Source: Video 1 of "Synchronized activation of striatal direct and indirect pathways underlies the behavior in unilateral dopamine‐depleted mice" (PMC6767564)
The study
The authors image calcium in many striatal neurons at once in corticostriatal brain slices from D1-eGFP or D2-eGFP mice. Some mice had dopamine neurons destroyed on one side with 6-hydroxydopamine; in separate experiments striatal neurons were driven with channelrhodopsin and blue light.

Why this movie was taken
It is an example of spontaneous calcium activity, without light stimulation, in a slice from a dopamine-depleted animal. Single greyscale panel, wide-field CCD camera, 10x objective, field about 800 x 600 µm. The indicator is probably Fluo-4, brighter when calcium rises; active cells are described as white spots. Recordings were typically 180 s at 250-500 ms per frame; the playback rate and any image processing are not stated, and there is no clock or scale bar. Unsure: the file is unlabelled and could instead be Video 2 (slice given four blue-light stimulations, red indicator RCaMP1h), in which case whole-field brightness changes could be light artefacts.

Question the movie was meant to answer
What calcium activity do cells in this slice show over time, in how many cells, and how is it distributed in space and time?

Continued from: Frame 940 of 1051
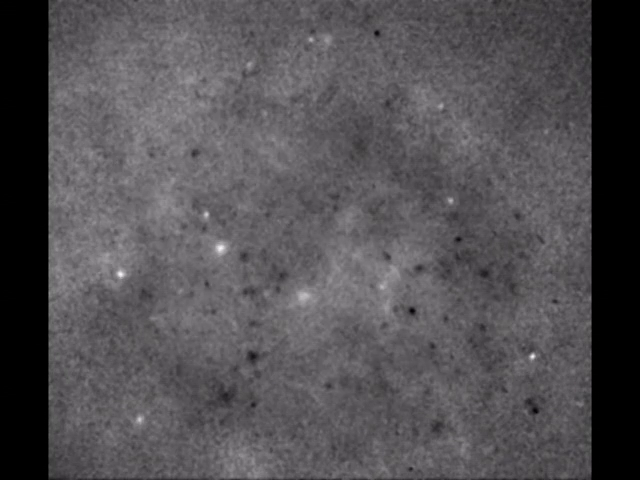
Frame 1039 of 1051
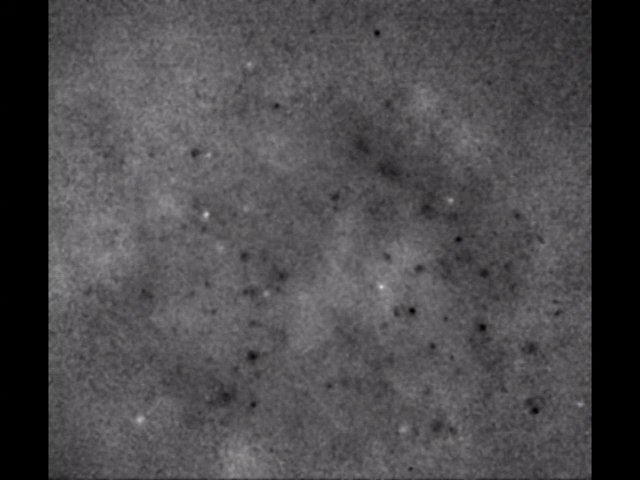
The neurons driven by the third train clear their calcium at different rates. One of the pair near the top is nearly gone by 957 and the other fades by about 1000. The left-flank cell falls to about a third by 989 and is lost by 1020, and its strong neighbour declines more slowly, as after the second train, so part of recovery is a property of each cell. The hazy cell left of centre holds its peak until about 1000 and is weak by 1039, outlasted by its haze, and the low-left cell barely declines. Such long plateaus probably mean continued firing, or slow calcium in an astrocyte.

Other cells follow their own course. A soma right of centre climbs slowly and stays bright. A small soma above the strong neighbour and one beside the hazy cell rise until about 989 and then weaken; a lower-right soma emerges after 973 and is still rising at 1039. Local inputs or release from inhibition could explain these, but slow astrocyte signals remain possible. The small soma that has stayed bright since the second train still does.

The compact right-hand soma disappears by 989, while the oblique dark patch and the right-hand dark spots deepen again. The fourth train has not yet arrived.

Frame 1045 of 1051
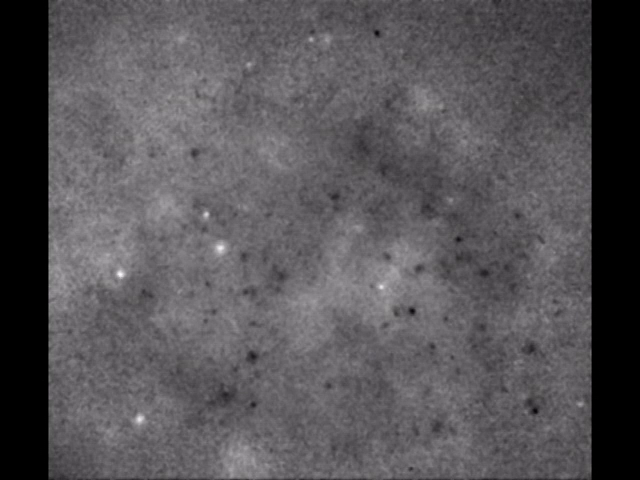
The fourth and last announced 14 Hz train drives the smallest group of its series, about nine clear somata. Between frames 1041 and 1043 the left-flank cell and its strong neighbour regain bright somata, the persistent low-left cell strengthens and the pair near the top returns. The hazy cell left of centre, prominent after the third train, does not return and loses more calcium, while a fainter central soma above it, silent last time, comes back. The core is thus dependable and the fringe is not. The left-flank cell and a member of the top pair occupy places that rose at all eight stimuli, continuous and pulsed.

The dwindling group echoes the continuous clip, while the left-flank cell still rises strongly, so recruitment weakens mainly by losing cells.

In the same step, the lower-right soma and the small one beside the hazy cell vanish and a right-hand soma fades, while some dark spots on the right fill in. Inhibition from driven projection neurons could silence cells, but losses this abrupt also fit frames left out during the light. The field brightens again, most in the centre. Nothing here identifies D1 or D2 cells, or states whether this slice lost its dopamine.

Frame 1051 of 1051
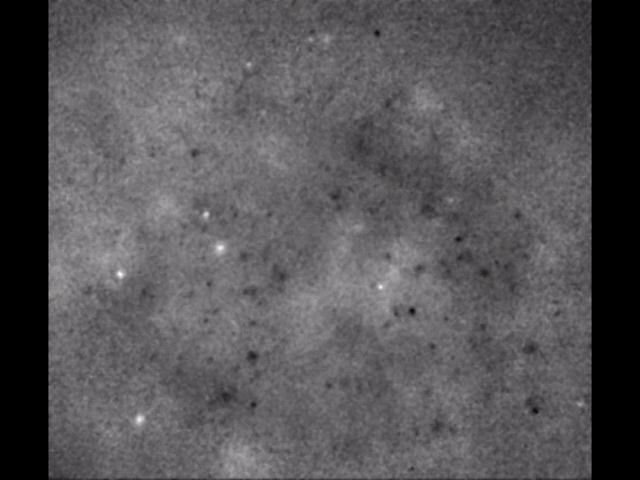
The driven cells hold their calcium to the end of the movie. The left-flank cell, its strong neighbour, the small soma above that neighbour, the low-left cell and the pair near the top show little change beyond noise, and no new cell joins. Earlier declines in the left-flank cell became clear only some fifteen to twenty frames after onset, so this short plateau is expected and cannot show whether firing continues or calcium is simply not yet cleared. Recovery from the fourth train is not recorded.

Overall, each clip contains four light-locked rises, matching its card. A small core, led by the left-flank cell, answers continuous light and 14 Hz pulses alike; around it, a larger and changing fringe joins some stimuli and shrinks with repetition, while other cells follow their own slow timing. Channelrhodopsin drive is the best explanation, because rises come together only at the stimuli and in discrete cells. The movie has no slice without channelrhodopsin and no blocker, so it cannot separate cells driven by their own channels from cells recruited through the circuit, and it cannot attribute the activity to D1 or D2 cells or to dopamine loss.

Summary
This is a light-driven slice, not spontaneous activity: the cards name RCaMP1h, continuous stimulation (four times), then 14 Hz patterned stimulation (four times). Striatal projection neurons rest at very negative potentials; channelrhodopsin current depolarizes them, spiking admits calcium, and pumps and exchangers clear it. In the continuous clip two cells first rose on their own (151-193), then light drove about 60, 30, 40 and 15 somata near frames 194, 292, 388 and 485. In the 14 Hz clip a few cells again rose alone (693-730), then trains near 732, 834, 938 and 1042 drove about 24, 13, 13 and 9. Between stimuli, cells recovered over tens of frames on individual schedules; a few rose late or climbed throughout. The left-flank cell, one top cell and the right-hand cell rose at all eight stimuli, and the left-flank cell's strong neighbour at all four trains. The group shrank with repetition, though not at every step.

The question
Partly. The movie shows scattered somata rising together at each stimulus, with no spreading front, a repeated core and a changing fringe; outside the stimuli, comparable windows contain at most one such rapid rise. The paper's separate spontaneous video has no such field-wide steps. Spontaneous activity is visible here only briefly, before each first stimulus and in late or slow cells between stimuli. Silent cells are invisible, so the active fraction is unknown. No light marker or clock is shown, and frames under the light may be missing, so latency and rates cannot be measured. Continuous and 14 Hz counts should be compared cautiously: the clips were shown in one order and each has its own starting image. Cell type and dopamine state are not given for this slice.

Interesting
1. A few cells answer all eight stimuli while many others join only once or twice. Strong channelrhodopsin expression or a resting potential near threshold could make the core; changing inhibition could select the fringe. High confidence in the repetition, low in its cause. Test: image channelrhodopsin expression, and repeat with glutamate and GABA-A blockers.

2. Cells active before a stimulus but not driven by it often lose half or more of their signal within a few frames (196, 295, 487, 736, 1045). Light-driven neurons can inhibit neighbours (PMC4195370), but omitted frames would look the same. Moderate confidence in the pattern, low in the cause. Test: continuous raw recording through the light, with and without GABA-A blockade, and a slice without channelrhodopsin.

3. Dark spots can be cells. The strong right-hand cell of the first clip is a dark spot in the second, deepening at rest and filling in at each train, as expected if it was still bright in the starting image. High confidence for that cell, moderate for the others. Test: unsubtracted images.

4. Haze outlasts somata around the left-flank cell (532) and the central cell (921), and the whole-field glow steps up at each train faster than it fades. Neuropil, deeper neurons or astrocytes may hold calcium longer; RCaMP photoswitching is unlikely (PMC3586699). Moderate confidence in the observation, low in its source. Test: two-photon imaging with separate neuronal and astrocytic indicators, and tetrodotoxin.

